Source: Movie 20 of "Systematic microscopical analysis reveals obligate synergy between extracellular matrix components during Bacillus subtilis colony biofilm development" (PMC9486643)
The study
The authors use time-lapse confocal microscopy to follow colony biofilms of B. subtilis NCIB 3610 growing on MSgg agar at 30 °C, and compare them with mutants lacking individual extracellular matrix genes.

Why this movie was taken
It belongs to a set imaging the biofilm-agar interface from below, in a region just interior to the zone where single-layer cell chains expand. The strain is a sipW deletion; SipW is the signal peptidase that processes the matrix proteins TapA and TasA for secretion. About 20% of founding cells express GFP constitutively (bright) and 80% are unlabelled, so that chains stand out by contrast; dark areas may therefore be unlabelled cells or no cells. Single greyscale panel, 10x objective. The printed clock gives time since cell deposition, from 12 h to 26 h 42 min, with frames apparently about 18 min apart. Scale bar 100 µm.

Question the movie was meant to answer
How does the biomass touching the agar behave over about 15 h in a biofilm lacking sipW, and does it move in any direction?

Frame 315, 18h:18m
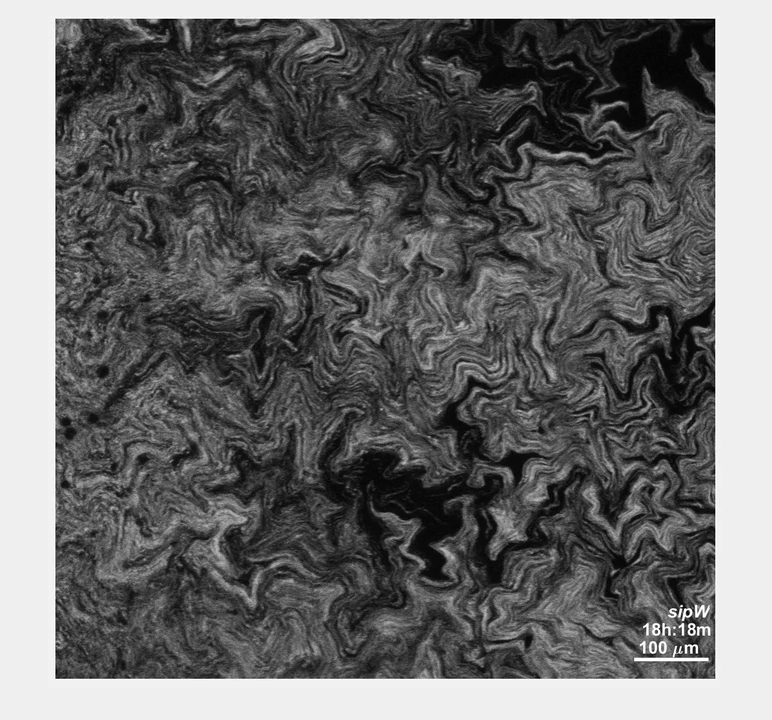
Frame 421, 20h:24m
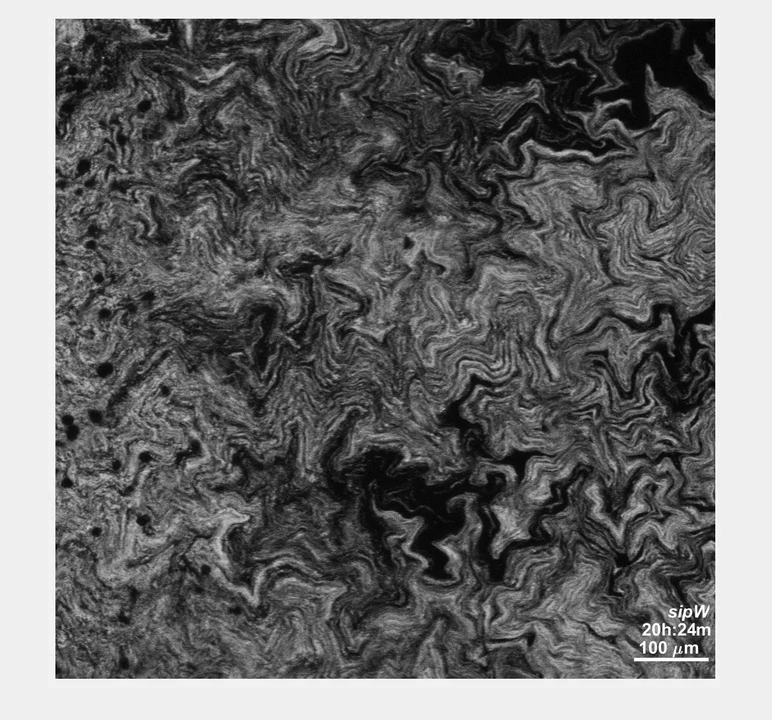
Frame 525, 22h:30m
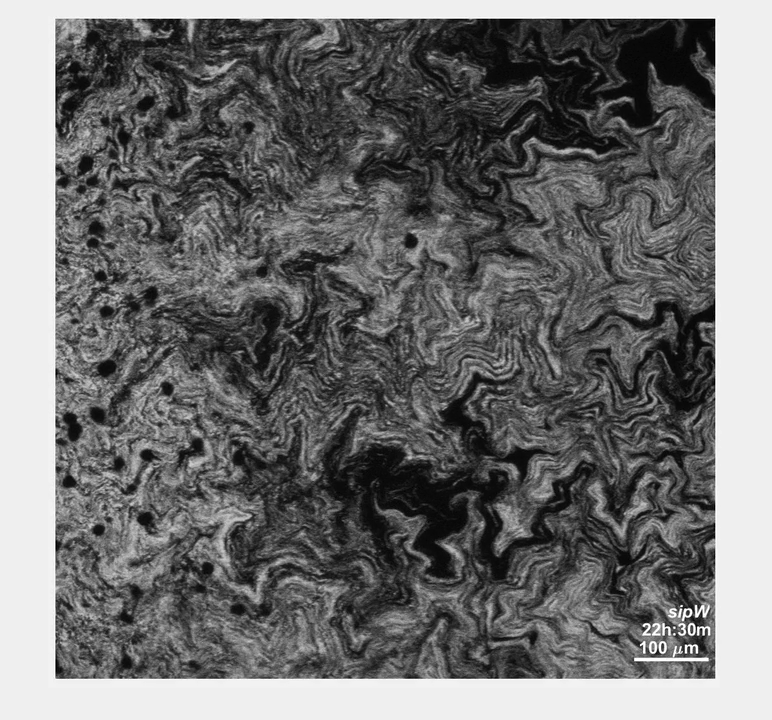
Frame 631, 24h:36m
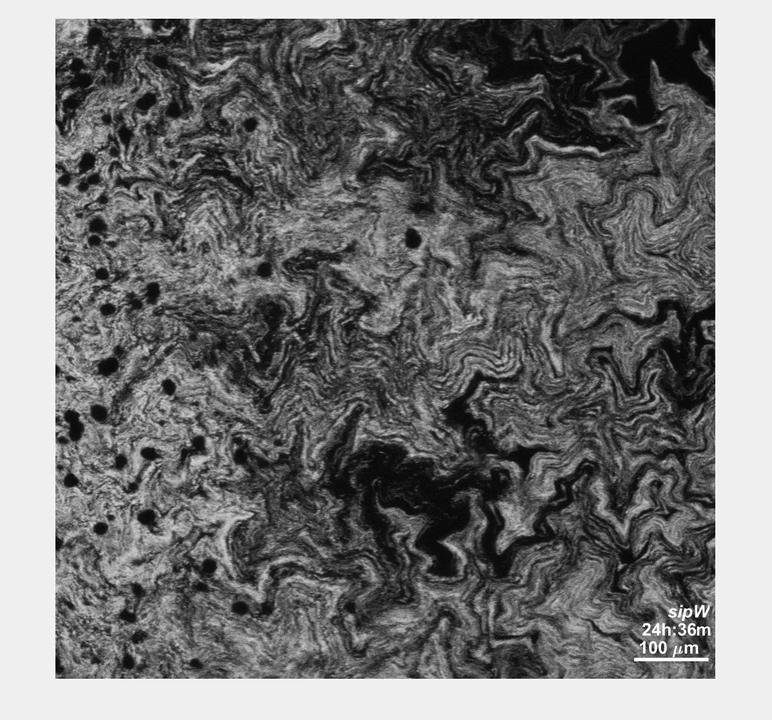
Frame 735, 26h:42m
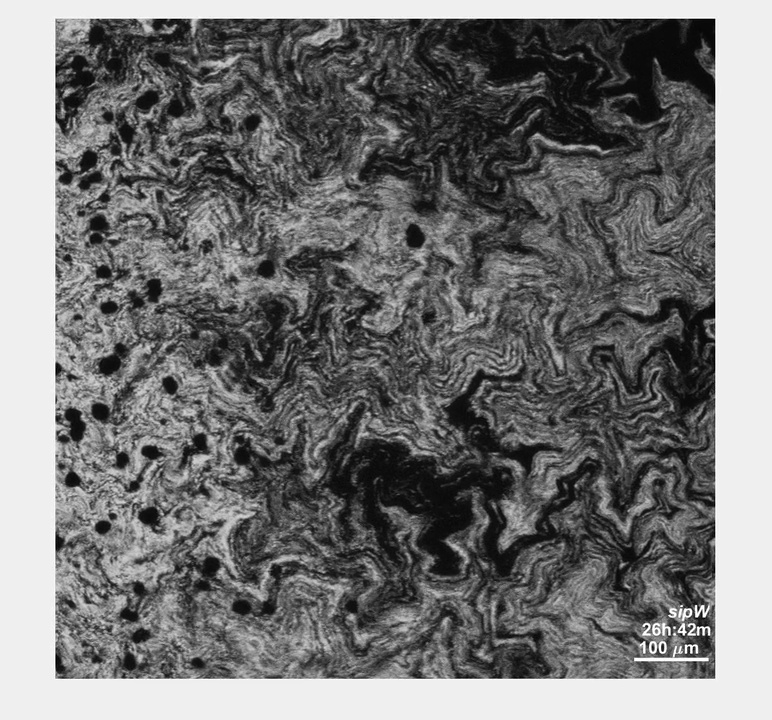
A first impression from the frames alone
Holes may nucleate at orientation defects of the folded chain pattern, not only where the biomass is old. Seen: the most advanced hole starts as an angular gap where folds meet, then rounds up, hundreds of micrometres ahead of the mature interior holes. Several later holes appear at V-tips or along junctions of dark bands. A compact dark spot near the sparse side also sits at such a junction, but it may be only an unlabelled gap. Established: in other layers of aligned bacteria, topological defects are sites where holes and new layers form. Inference: packed chains act as a nematic-like sheet, and three-armed junctions are under-packed or under tension, so contact with the agar fails there first. Position in the colony would set when holes open, and the defect pattern would set where. The notes mention weak packing but do not test a defect-type rule.

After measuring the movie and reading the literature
Colony holes show no repeatable link to defects
Round dark holes open at the base of bacterial colonies lacking TasA-pathway matrix proteins, but mapping the cell-chain directions hours before the holes appear shows no repeatable tendency for them to start where the chain pattern has a defect.

In the sipW colony seen from below, round dark holes open in the packed cell chains from about 14-15 h onward and enlarge in place. I tracked 53 sites backward with optical flow, requiring that each was not dark early and was dark at the end. They open first in the interior: onset rises with edgeward position (Spearman 0.54). One isolated hole opens far ahead of the cluster, first as an angular notch, then round. The first reader described that hole correctly in outline.

The claim that holes nucleate at orientation defects is not supported as a general rule. I computed chain orientation and located +1/2 and -1/2 defects; the method recovered both planted defects in a synthetic pattern. The isolated hole had no defect within 20 px (28 um) at 12-15 h and lay among aligned chains beside a bright fold. Defects appear next to it at about 16 h, after slight dimming but about an hour before the notch is obvious, so for this one hole the order is unsettled. Across sipW holes, distances to all defects at 12, 13.5 and 15 h matched random points of equal depth and brightness (p=0.19, 0.32, 0.46). The test had about 90% power if one hole in four sat on defects, but only 57% for 15% of holes.

Some results go the other way. Maps 2.4 h before each sipW onset put holes closer to defects of both signs (12.4 vs 15.6 px, p=0.017), and late holes gave p=0.033 at 12 h. These are uncorrected, and at the 2.4 h lead the sites are already dimmer, so a forming hole may create its own apparent defects; that is inference. Replication decides it: tapA (21 holes) gave a nominal -1/2 link (p=0.011), tasA (64) and tapAtasA (22, doubtful by eye) gave none, and all 160 holes pooled gave 14.2 vs 14.8 px, p=0.20.

Holes do tend to start at spots slightly dark at 12 h (pooled p=0.004). Thinner packing could explain this, but so could selection for final darkness and the 80% unlabelled founders. The compact spot near the sparse side is best read as a gap between folds.

The passages and figures of the source paper that I opened report neither holes in these mutants nor defects; Fig. 7A shows unremarked round dark spots in older wild type. Figs 1-5 were not opened. Defects in chaining B. subtilis and holes at -1/2 defects in Myxococcus are published. What the holes are, and why they open, is untested: one channel of maximum projections cannot separate detachment, lysis and inclusions.

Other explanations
1. Weak or short-lived defect preference, in sipW and tapA only, shortly before opening or in late holes: the results listed as 'against' above. Against it: late and edge effects fade by 15 h (p=0.39 and 0.59 for any defect), the late-hole gradient effect (0.085 vs 0.064, p=0.017 at 12 h) falls to p=0.12, and tasA goes the other way (coherence higher, one-sided p=0.99). About 15%.
2. Holes start at slightly dark, perhaps thin, spots: pooled local brightness 0.934 vs 0.979 at 12 h, p=0.004, 160 holes. Against biology: holes were selected for final darkness, and 80% of founders are unlabelled, which favours dark strands. In late sipW holes alone it is absent (p=0.48). Association seen, cause untested.
3. Mineral or other inclusion excluding cells: calcite forms in B. subtilis colonies, and an angular start would fit. Against: reported over days to weeks. Untested here; about 10-15% as the nature of the holes.
4. Local death, lysis or lift-off from agar: fits position and growth, but no marker and only maximum projections. Untested.
5. Unlabelled clone drifting in: unlikely for the selected sites, which darken in place and enlarge; fits the sparse-side spot.
6. Drift, splice or repeat artefact: slow 10-15 px shift followed with flow; 50 distinct time points, no splice seen.

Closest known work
Nearest: PMC6533293 (opened, passages): chaining B. subtilis forms +1/2 and -1/2 defects by folding and edge splitting; abstract says defects control stress and initiate sporulation sites. Same: organism, folded chains. Differs: no hole result in the passages read.
PMC11754464 (opened, passages): M. xanthus; states -1/2 defects favour holes in the monolayer and +1/2 favour new layers, citing earlier work. Same: the proposed rule. Differs: gliding cells, thin layers.
PMC5515261 (opened, passages): calcite in B. subtilis colonies.
Not opened, search only: PMC7823598, biofilm-agar topography; PMC13343845, cannibalism.
Left as new: only that holes open at the agar face of these mutants in the interior first, which I did not find described; the defect rule itself is not shown.

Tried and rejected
Three smoothing scales and four fixed times in sipW; leads of 0.9, 1.5 and 2.4 h, late and edge subsets; orientation gradient, coherence and local darkness. The 16.2 h -1/2 result (p=0.026, 0.23 vs 0.10 within 8 px) is not used as evidence of nucleation because sites were already darkening (0.864 vs 0.985). Candidates dark from 12 h were excluded, so holes opening inside dark bands are only partly tested. My hole list is incomplete (merged, border and some visible holes missed) and includes a few doubtful small sites; in the other movies detection was automatic and not checked one by one.

